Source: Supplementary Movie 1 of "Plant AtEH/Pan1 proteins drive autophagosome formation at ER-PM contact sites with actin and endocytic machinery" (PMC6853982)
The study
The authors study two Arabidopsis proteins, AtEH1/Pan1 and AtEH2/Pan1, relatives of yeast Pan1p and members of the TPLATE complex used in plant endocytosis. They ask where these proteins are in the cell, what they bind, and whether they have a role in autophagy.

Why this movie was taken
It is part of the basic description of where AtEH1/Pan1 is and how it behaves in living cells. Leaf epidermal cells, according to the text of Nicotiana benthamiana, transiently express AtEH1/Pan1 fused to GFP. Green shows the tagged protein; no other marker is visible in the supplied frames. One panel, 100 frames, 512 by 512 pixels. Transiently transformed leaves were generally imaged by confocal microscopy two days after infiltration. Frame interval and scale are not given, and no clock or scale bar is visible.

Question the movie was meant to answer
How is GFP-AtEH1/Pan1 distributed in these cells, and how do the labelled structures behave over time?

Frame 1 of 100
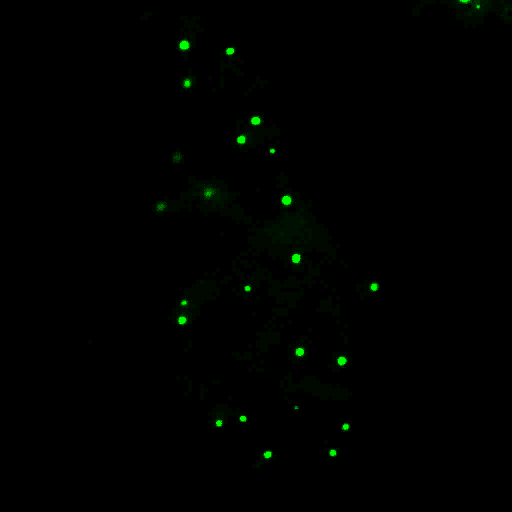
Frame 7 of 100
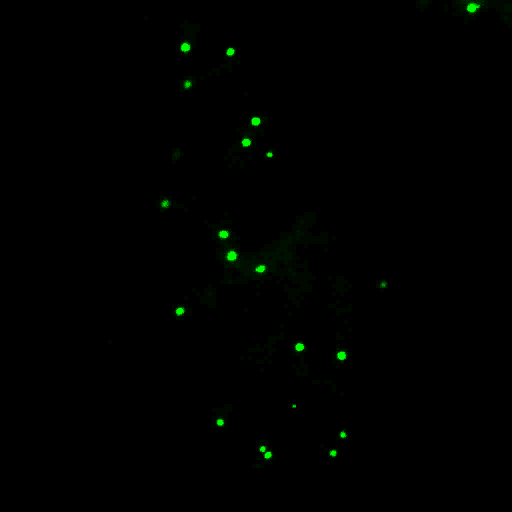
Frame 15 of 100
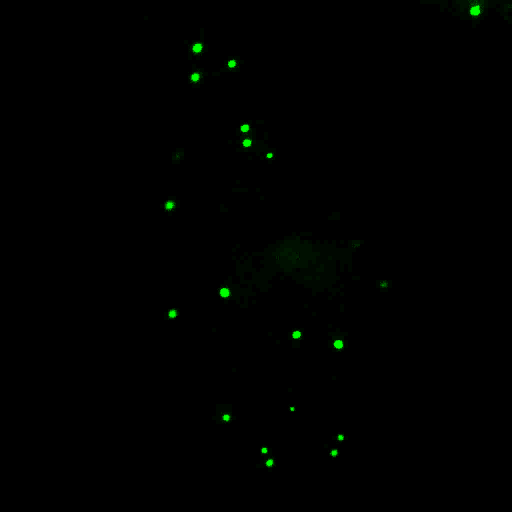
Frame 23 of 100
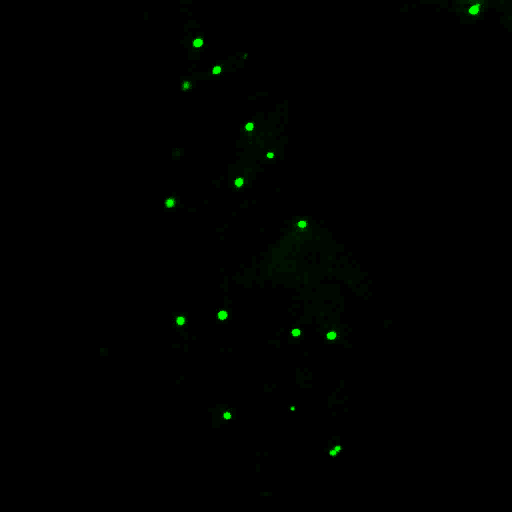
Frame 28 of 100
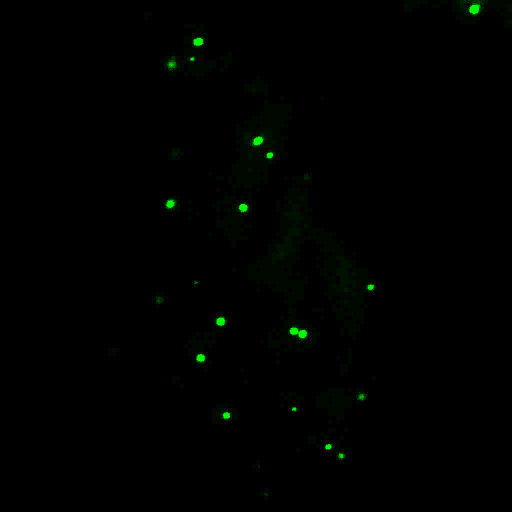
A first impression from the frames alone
A small body stays parked for about eighty frames, then jumps in about two frames and parks again. The small body holds almost the same position in every supplied frame from 3 to 83 while larger bodies come and go around it. By 85 it lies several body diameters away, close to the larger upper body, and it then stays near that new place to 100. The notes saw the late run but not the long dwell before it. Streaming passes nearby throughout, so passive suspension is hard to reconcile with such stillness. Inference: it was tethered and then released or pulled, and recaptured elsewhere. A stagnant flow region that suddenly shifted is the main rival.

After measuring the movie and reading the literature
Parked protein body abruptly hops and parks again
In one leaf cell, one small GFP-AtEH1/Pan1 body sat still for eighty frames, then moved about thirty pixels in two frames and parked again beside a bigger body; a later paper already describes parked bodies of this protein leaving their place.

The decisive tests of the first reader's inference cannot be run here. There is one movie, one green channel, no membrane, ER or actin marker, no inhibitor, no inert particle and no frame interval. Tethering, release and recapture are therefore untested. What can be checked is the motion, in one body of one cell.

That motion is real. The body was followed in 100 of 100 frames. From frame 4 to 83 its position varies by less than 1 px SD on each axis. It then moves 12.4 and 17.5 px in two frames, steps back 6.4 px and stays. Only it and the larger upper body occupy the local crop in frames 80 to 90, so it was not replaced. A body about 50 px away stayed still, and the number of neighbours moving at the time was average, 1 or 2 against 1.5. Two neighbours did shift by about 5 to 7 px in single frames, so a local flow change is unlikely but not excluded.

It is not exceptional that bodies park and leave: 21 tracks hold a dwell of at least 20 frames, and 8 of 21 then depart fast. Only this body meets the strict park-jump-park rule. Parking fills 74% of track-time, and long pauses are normal for other organelles in such cells. Stillness alone therefore does not show a tether.

While parked, the body's thresholded area rises from about 40 to 96 px. I tested whether growth precedes release and it does not hold up as a rule: 6 of 21 dwells grow, 4 of 21 grow and then leave fast, where 2.3 would be expected, and 3 of 8 tracks without a long dwell grow too. Saturated pixels and rising haze make focus or brightness change a likely part of it.

The source paper shows contact-site puncta stationary with added VAP27-1 and most puncta mobile without it, which both suggests an anchor and argues against one being usual here. The nearest paper, PMC7615741, describes the same protein in the same leaf system as immobile plasma-membrane puncta that gain intensity and then dissociate from their place, likely through actin.

I conclude that the observation is confirmed, the mechanism cannot be told from this movie, and the kind of behaviour is already known. Cortical holding and actin-driven departure is my best guess at about 55%, with ordinary pause-and-run at about 33%. What is left is one event of re-parking beside a larger body without fusion, a lead only.

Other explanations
1) Ordinary pause-and-run motility with no specific holding site: about 33%. For: PMC13680970 finds plant organelles in this cell type spend 2-7% of time in linear motion and 50-60% wiggling; 74% of track-time here is parked, and 8 of 21 dwells end in a fast departure. Against: this is among the longest and tightest dwells (detrended jitter 0.76 px). No measurement here separates it from anchoring.
2) Stagnant cytoplasm that suddenly shifted: about 10%. For: one neighbour moved up 7.1, 4.3 and 5.0 px and the upper body 4.7 px in those frames. Against: the motions differ in direction, the number of moving neighbours was average, and a body about 50 px away stayed still. Flow itself was not measured.
3) Two different bodies: about 1%; against, a check.
4) Stage drift, splice or tracking error: about 1%; against, checks.
5) For the growth only: slow focus or brightness change instead of real enlargement: about 60%. For: mobile bodies grow as often, haze rises, pixels saturate. Against: (301, 114) is flat (ratio 0.96).

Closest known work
Nearest: PMC7615741 (opened; text and legends, not its video). Same protein and same leaf system; Fig. 3a and Video S1: immobile plasma-membrane puncta gain intensity, then dissociate from their original location. Same: long stay, then departure. Different: called condensates, has a membrane context; re-parking beside another body is not in the passages read.
PMC6853982 (source, opened): stationary and mobile puncta, Supplementary Fig. 7.
PMC13680970 (opened): pauses and runs of mitochondria, peroxisomes and Golgi in N. benthamiana.
PMC5853478 (opened): optical-trap evidence for Golgi-ER tethering.
PMC59480 (Nebenfuhr 1999, stop-and-go Golgi): not available to open, known from a reference list.
Left as new: only the re-parking beside a larger body after touching distance without fusion, 1 event.

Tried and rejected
Body swap: rejected. Whole-field drift or splice: rejected. Visible fusion as the source of growth: no detected neighbour closer than 18 px during the dwell. Local haze change as trigger: fluctuates throughout, no clear link. Unusual neighbour motion at the jump: not found, 1 or 2 against a mean of 1.5. Growth as the cue for release: not supported, 4 of 21 dwells do both against 2.3 expected, and 3 of 8 mobile tracks grow by the same rule. Siblings of the whole event: none under the strict scan, several under looser ones.

